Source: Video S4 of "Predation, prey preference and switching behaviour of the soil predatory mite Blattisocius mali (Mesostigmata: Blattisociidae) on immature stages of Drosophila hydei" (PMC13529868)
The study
The authors keep adult female B. mali mites, reared on flies or on acarid mites, in small cages with eggs, larvae or pupae of wild-strain D. hydei, and measure feeding, egg laying, survival and choice between prey stages.

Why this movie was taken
It belongs to side observations of mite and larva behaviour. A single female, starved for 24 h, was caged with larvae of one instar; the movie follows her with one larva outside any larval group. File order suggests a third-instar larva (S4), but the larva looks small in the frames, so a first-instar larva (S3) is possible. The mite's rearing diet is not stated. Greyscale view, no stain or marker, one panel. The cage is a conical hole (12 mm wide at the top, 5 mm at the bottom) with white filter paper as its floor, closed by a coverslip. The movie covers about the first minute of the encounter; no clock or scale bar is visible in the frames supplied.

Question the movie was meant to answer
How do the mite and the larva behave towards each other during an encounter?

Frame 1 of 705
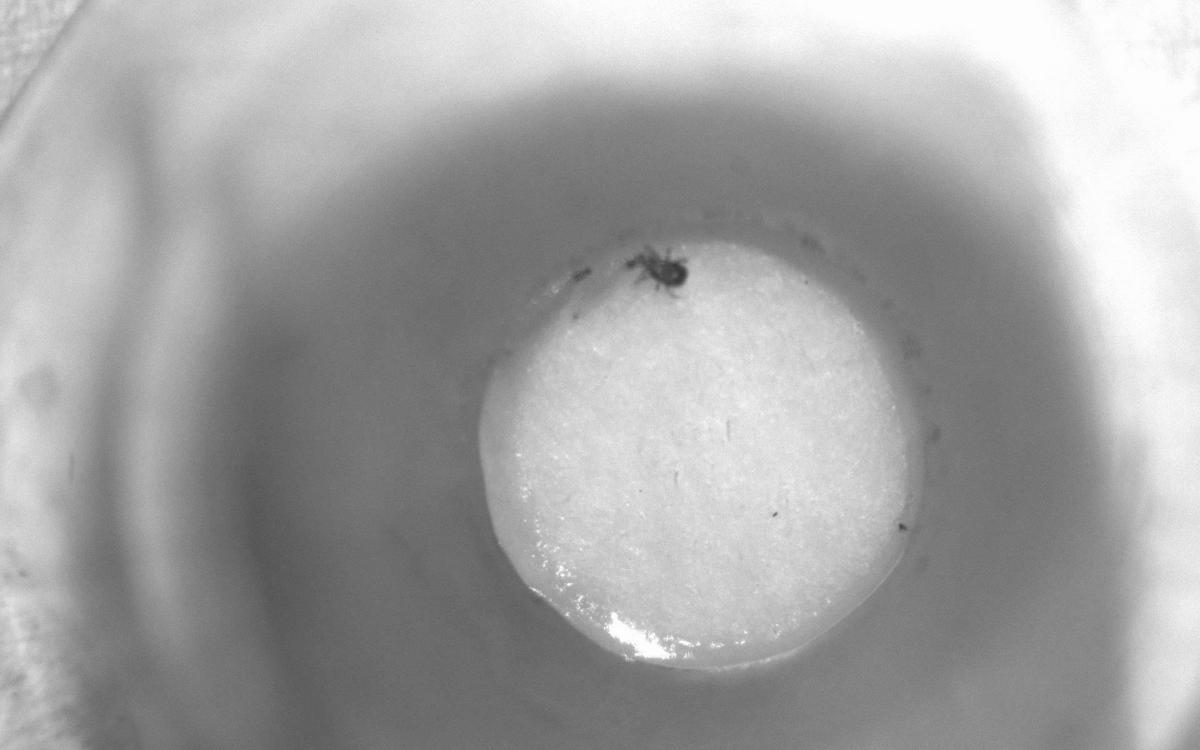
This is a predator and its potential prey confined together: a starved adult female *Blattisocius mali* and, it seems, two soft-bodied *Drosophila hydei* larvae. Mesostigmatid mites like her walk on the last three pairs of legs and use the first pair largely as feelers, whose tarsi carry touch and chemical receptors. She must therefore usually find prey by contact and scent, then grasp it with retractile, pincer-tipped chelicerae (PMC8085810) and take up fluid. The larvae have no legs or hard armour; *Drosophila* larvae answer touch by withdrawing and casting the head, and harmful stimuli by rolling (PMC3748116). A day without food should raise her motivation to attack, so the encounter tests whether that drive overcomes a larva's size and vigour.

The female is at the margin of the paper floor, standing on spread legs. Scaled to the 5 mm floor, her body is roughly half a millimetre long. The larvae are so translucent that their dark mouth skeletons show best. One is probably the short dark bar with wet highlights by the wall, about half a millimetre from her. A second may already touch her: a faint pale band about 0.9 mm long runs from a small dark spot, probably its tail, to a dark lump at the tip of her front. One frame cannot show whether she grips it, and no feeding is evident.

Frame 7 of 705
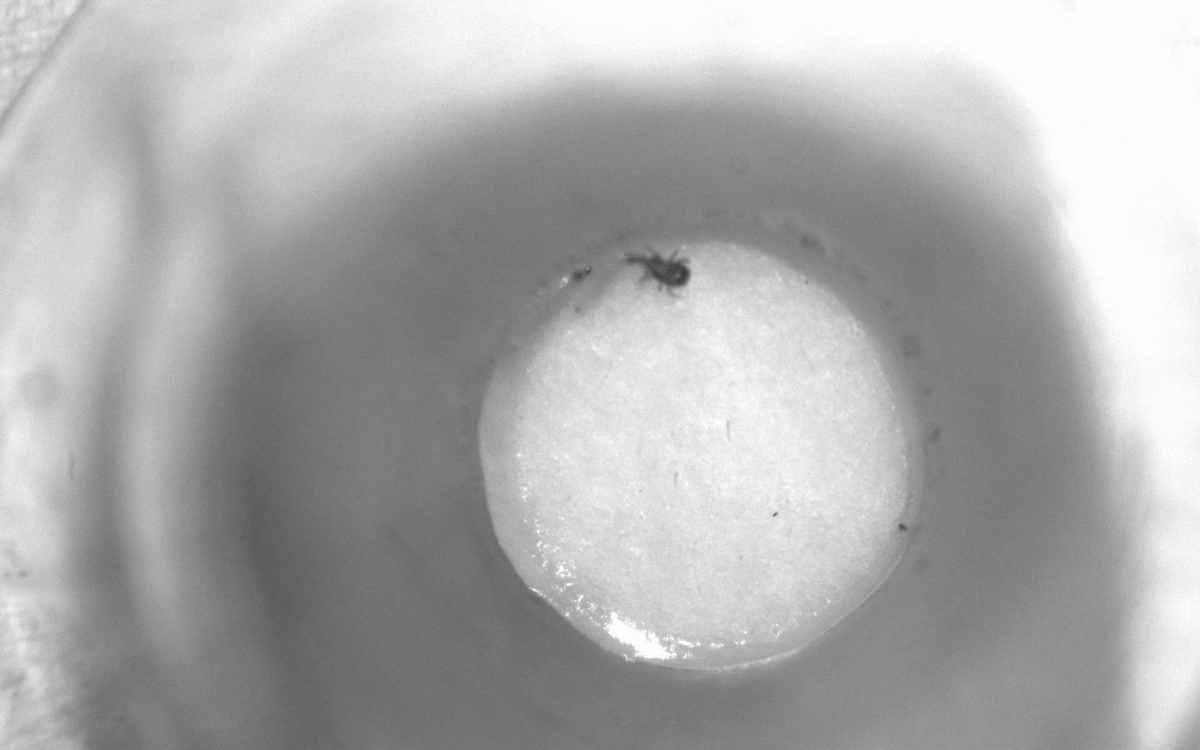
Both larvae seem to be moving while the female holds her ground. In the one by the wall, the dark bar rearranges and the wet highlights beside it shift and brighten while specks on the paper stay fixed. The bar is best read as the mouth hooks and their dark internal skeleton, showing through transparent cuticle as muscles move the head, so debris is unlikely.

The nearer larva may be shortening against the female. Its presumed tail spot creeps about 0.1 mm toward her, while the dark lump at her front hardly moves. A larva contracting with its head held or pressed in place would look like this, though its outline is too faint to be sure.

The female's body shifts back very slightly while her front end stays nearly in place, which looks like a change of stance and not a step or a lunge. She and the lump at her front are still almost half a millimetre from the wall-side larva's head. If the movie spans about a minute, this is only half a second, so her stillness does not show indifference.

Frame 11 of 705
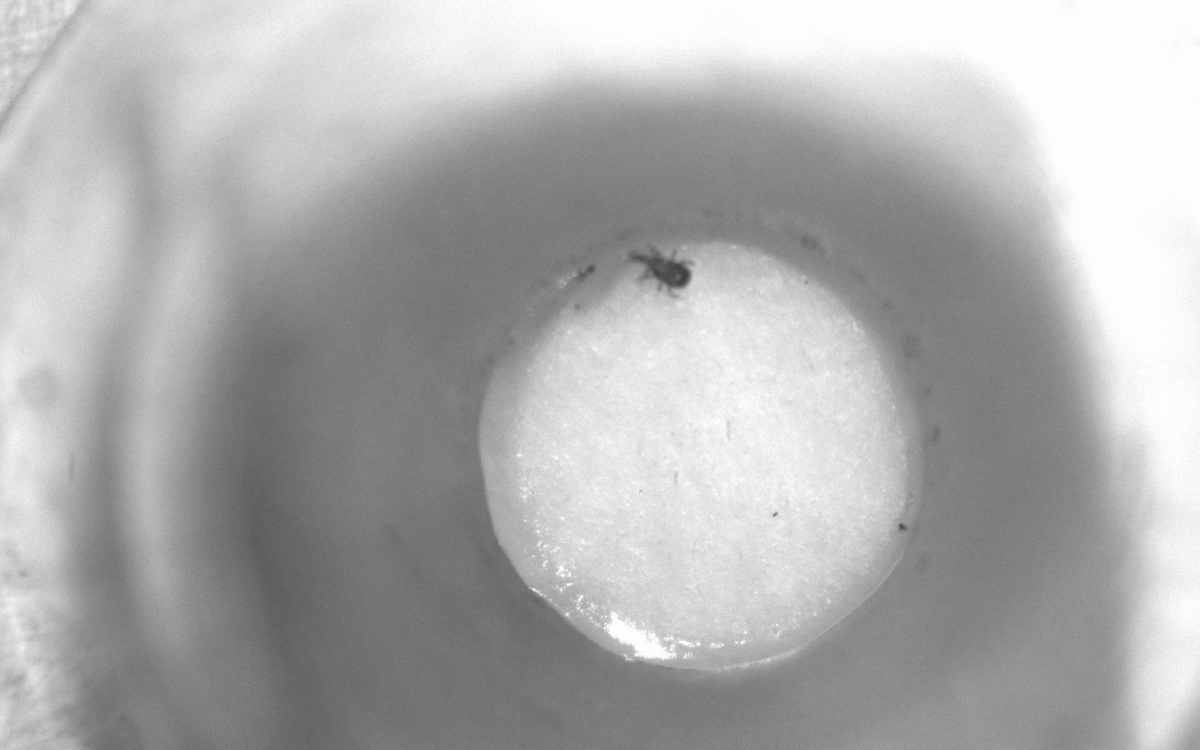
The wall-side larva seems to be starting a crawl along the edge of the floor, with its head end pointing toward the mite. The dark bar, still best read as the mouth hooks and internal head skeleton, stays almost in place. Farther along the wall, a faint dark spot, probably the tail with its posterior spiracles, shifts about 0.1 mm in the same direction. The two ends lie about 1.3 mm apart, and the change in that distance is too small to trust. In *Drosophila* larvae, forward crawling is driven by contraction waves that start at the tail and run to the head (PMC3156121), so a tail moving first would fit. A larva this long is small for a third instar.

The nearer larva's tail spot has nearly stopped, and its presumed head stays at the female's front. She barely changes posture. Nothing here shows an attack on the wall-side larva, so its movement looks like ordinary crawling.

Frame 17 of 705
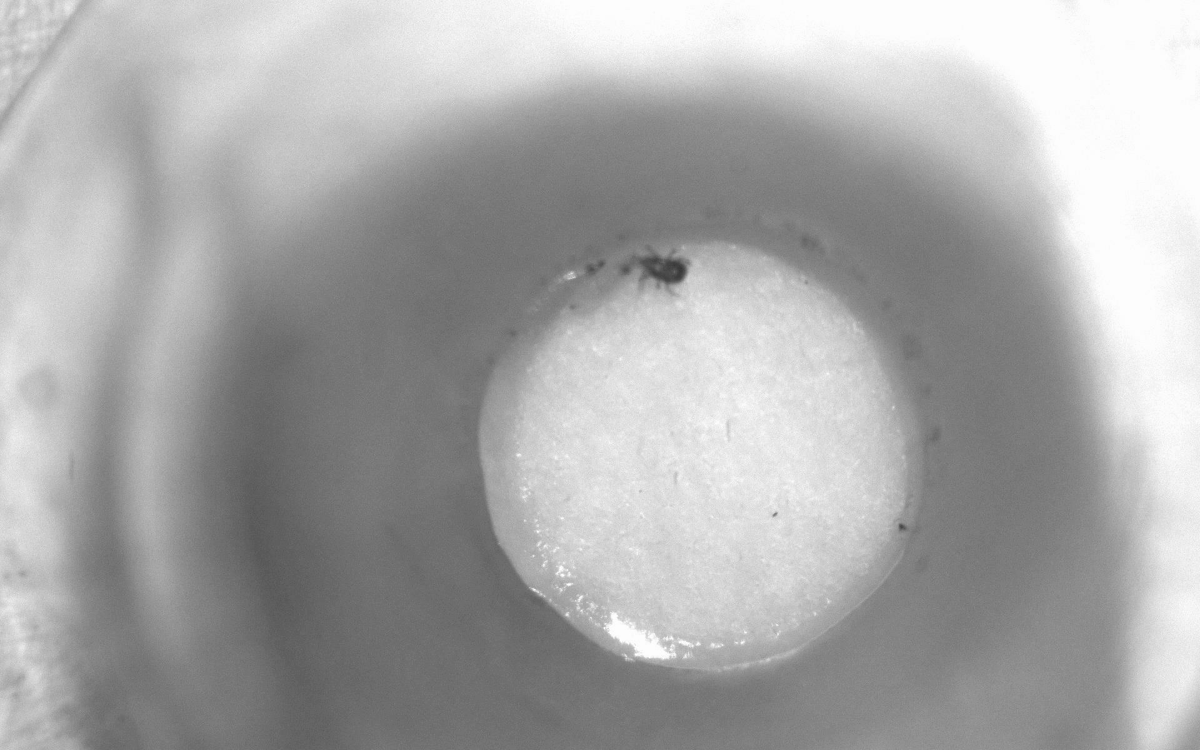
The female turns, and the dark lump at her front separates from her outline, showing that it does not belong to her body. She swings her rear one way and her front the other, so her axis comes more nearly into line with the floor edge, while her body stays nearly in place. The lump drops about 0.1 mm away from the wall together with her front end. It still forms one end of the faint pale body whose other end is the nearby tail spot, so it is probably the second larva's mouth skeleton. Moving with her front suggests contact or a hold; a foreleg tip cannot yet be excluded.

The wall-side larva keeps coming. Its head skeleton and its tail spot each advance about 0.1 mm, so its body stays near 1.3 mm long. That fits ordinary forward crawling and brings its head to within about 0.2 mm of the second larva's presumed head. No piercing, writhing or recoil is visible.

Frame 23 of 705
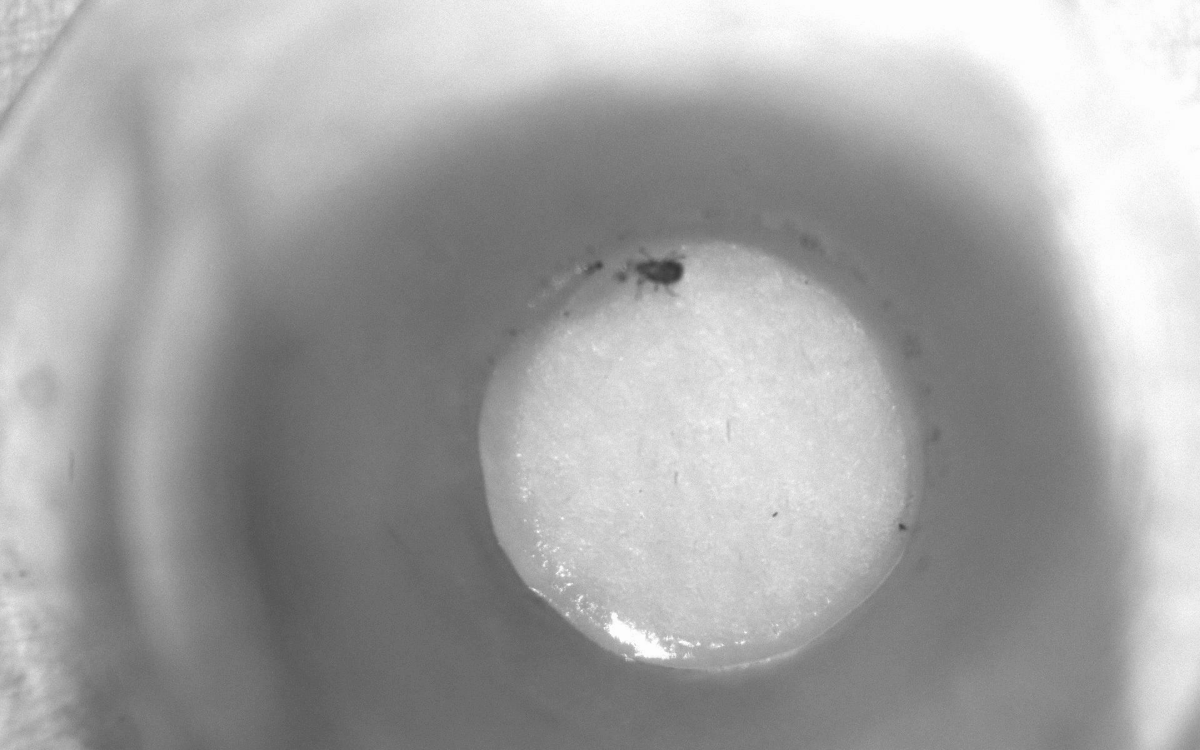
The female and the nearer larva shift together, as they would if she were holding it. She moves about 0.05 mm toward the larvae, her front end lowers and her body axis levels out, with her legs still braced on the paper. The nearer larva's presumed head and its tail spot each move about 0.1 mm away from the wall and slightly away from her, so the whole animal shifts as one. A foreleg tip would not explain the matching movement of the tail. The larva backing off and drawing her along is probable, but her stepping forward and pushing it would look similar.

The wall-side larva's head skeleton stays almost in place and so does its tail, so its advance has paused. Its body wall is still active: the concentrated wet highlight behind the head spreads into a broken row about 0.8 mm long, probably because segments are folding or tilting as muscles contract. No piercing or rolling is visible.

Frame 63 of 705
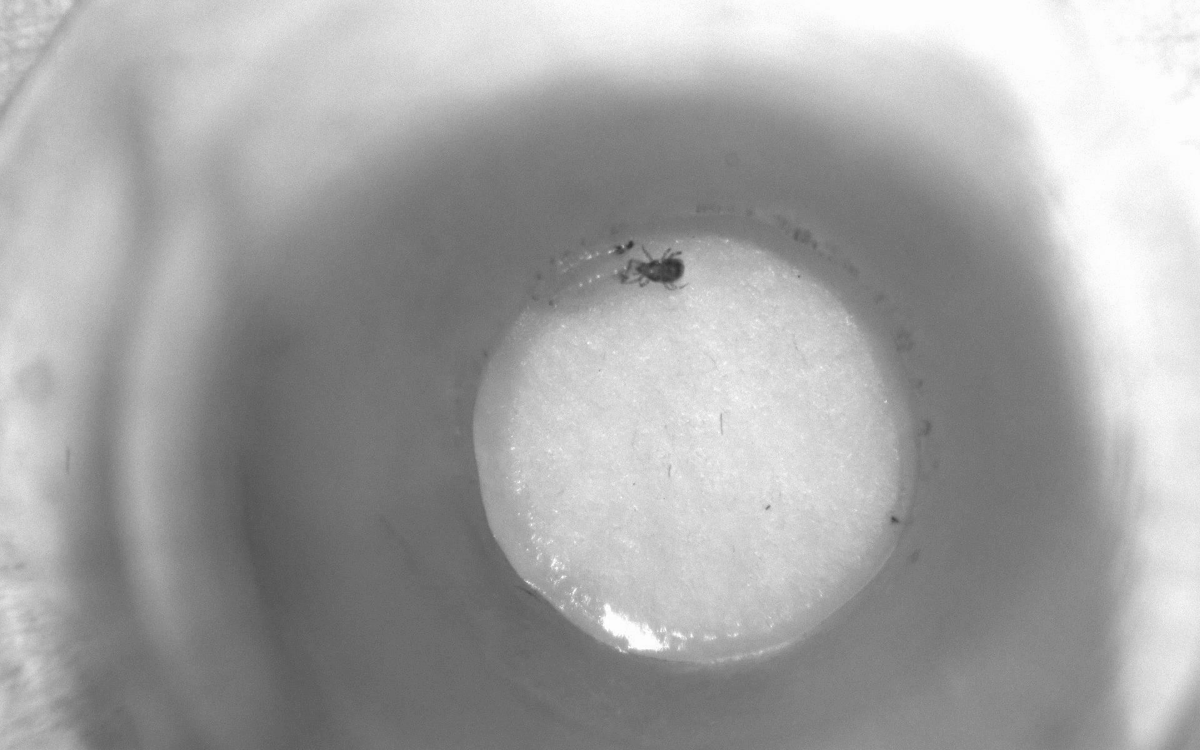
The wall-side larva has resumed crawling, and its head now passes beside the female's front end, while a second larva lies parallel to it with its head at her mouthparts. Relative to fixed specks on the paper, the first larva's head skeleton and tail spot each advance almost 0.5 mm, and its length stays near 1.3 mm. That net displacement strengthens the case for repeated crawling waves, and the earlier halt was only a pause.

Each larva has its own row of wet highlights, its own dark mouth skeleton and its own tail spot. The second larva is about 0.9 mm long, and its mouth skeleton reaches almost to the female's front, where a foreleg and palps surround it. She and this head move together: both shift about 0.15–0.2 mm one way, then back toward the larva, as if the larva pulls and she gives or hauls. This is the best sign so far that she holds it, although no chelicerae can be seen in it. The first larva neither writhes nor recoils; its wallward course could be mild avoidance or simple edge-following.

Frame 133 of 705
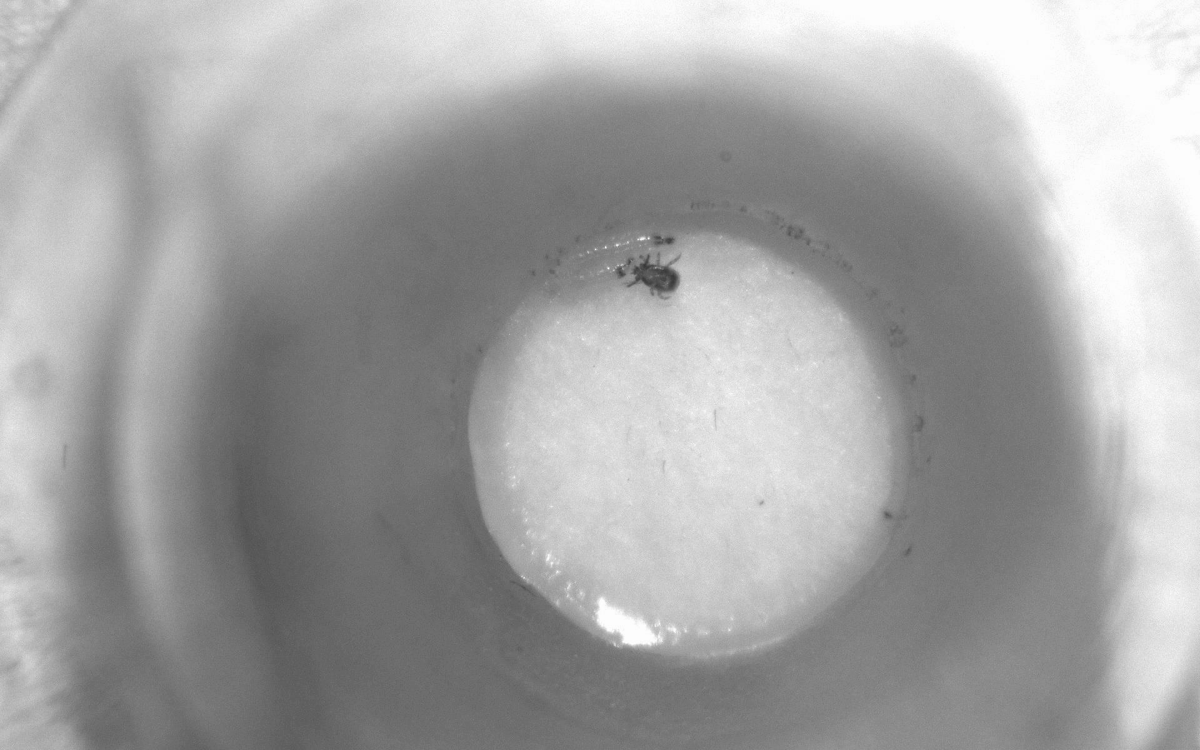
The first larva crawls past while the female stays engaged with the second, so her contact with the passer-by looks like exploration and not capture. Early in the interval its head swings in among her near-side legs, and a foreleg tip meets it. It then draws its head back about 0.2 mm before going on. *Drosophila* larvae withdraw the head when touched (PMC3748116), so a mild response to her leg is likely, though an ordinary head sweep is possible. A leg touches it again later without stopping it. Its head ends about 0.5 mm farther along and level with her body.

The second larva's head and the female's body rock toward and away from each other's side in step, about once every 3 s if the movie lasts a minute. The head travels about 0.2 mm per swing and she about 0.15 mm. Such tight coupling suggests that she grips the head while the larva pulls back, dragging her forward. She also moves about 0.15 mm from the wall and turns her rear outward. I see no piercing or rolling.

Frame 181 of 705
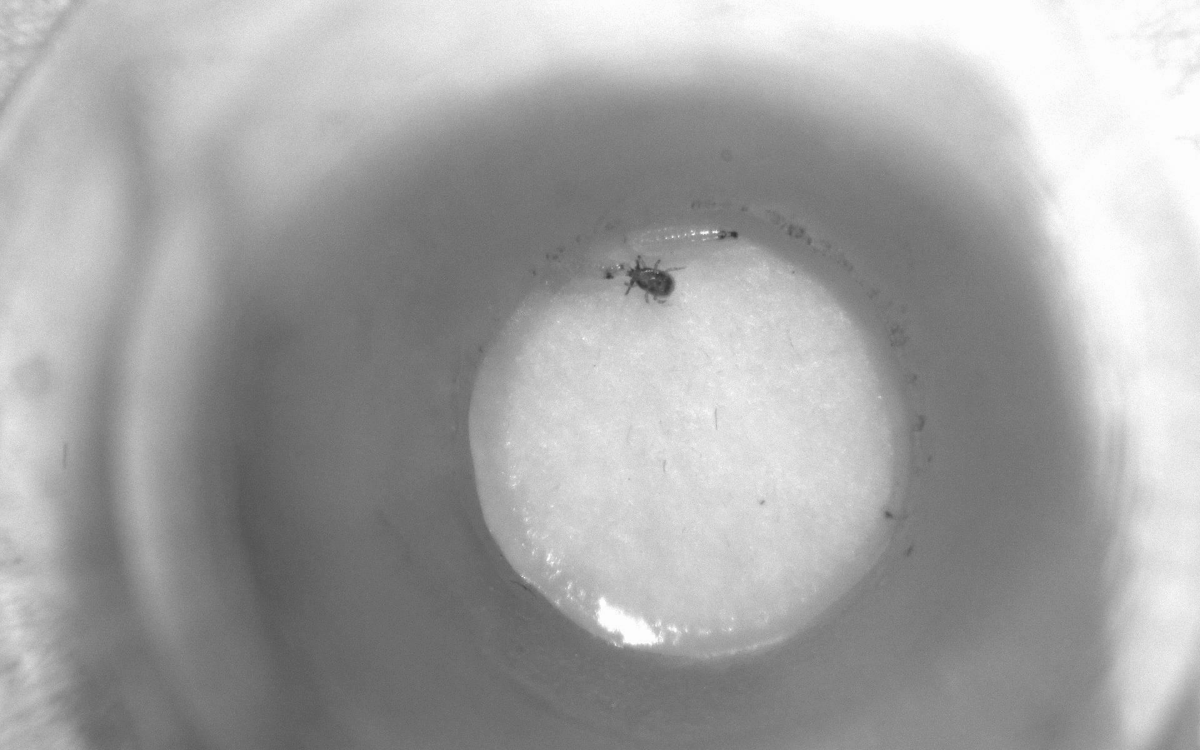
The first larva has crawled clear of the starved female without being attacked, probably because she is occupied with the second. Its head skeleton advances about 0.8 mm along the wall and is now beyond her rear. It travels in strides of about 0.25 mm separated by pauses and one slight slip back, with a stride every 1–2 s if the movie lasts a minute. That rhythm fits peristaltic crawling. The strides come closer together toward the end, but nothing marks a sudden escape.

The second larva's head stays at the female's front, still capping its own row of highlights. It draws back by about 0.2 mm, returns and draws back again, and her body follows each swing by about 0.1 mm with no resolvable delay. The larva therefore seems to tug against a hold, although her own stepping could drive the same motion. Her legs stay spread and braced as she turns slightly. Neither larva rolls, and piercing cannot be seen.

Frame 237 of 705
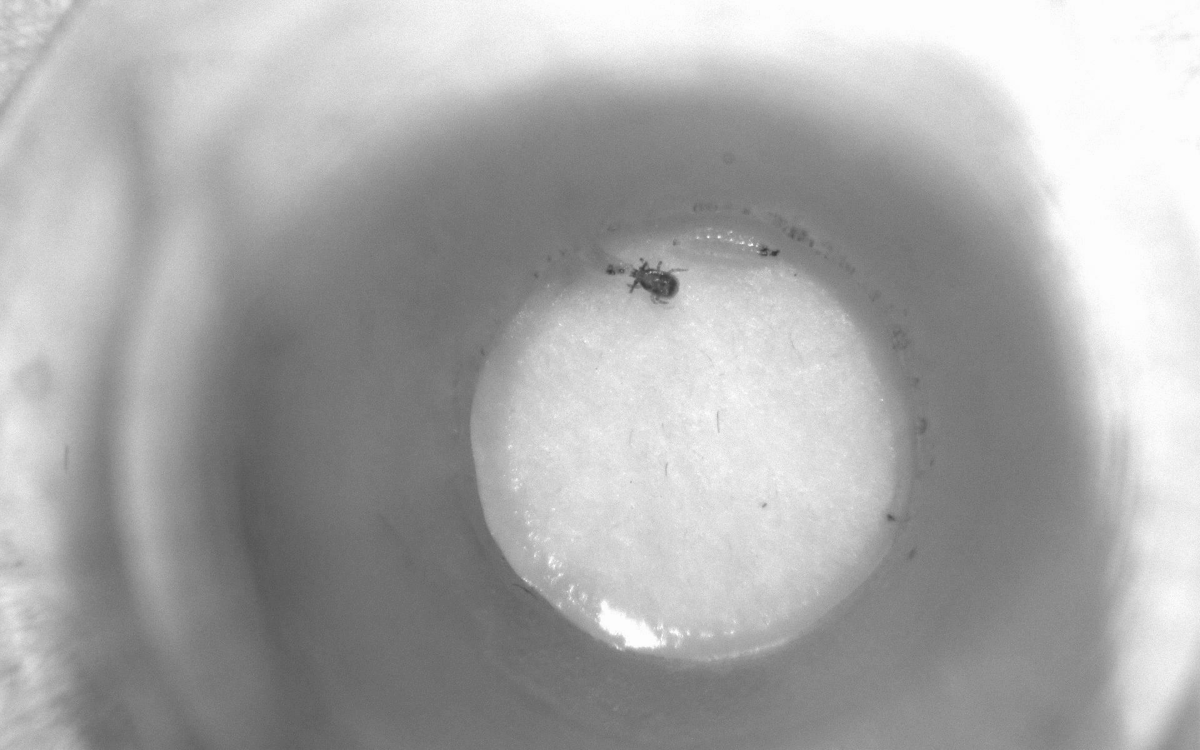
The first larva interrupts its crawl with a head cast, then resumes travel away from the female. Its dark head skeleton swings sharply up the wall, then returns to the floor edge, while its small tail spot stays almost in place as an anchor. In *Drosophila*, such sweeps are made by one-sided contraction of the front segments between runs of crawling (PMC3156121), so probing the wall is a better reading than escape. Crawling then resumes, leaving the head some 0.4 mm farther along. The tail spot, now clear of the female, lies about 1.2 mm behind the head, so body length has hardly changed.

The female does not pursue, even with this larva's flank within easy reach of her legs. She stays braced with the second larva's head at her front. That head comes toward her by just over 0.1 mm, then draws back by about 0.1 mm, and her body again shifts with it. The coupling continues more slowly than before, as expected if the hold persists; no rolling is visible.

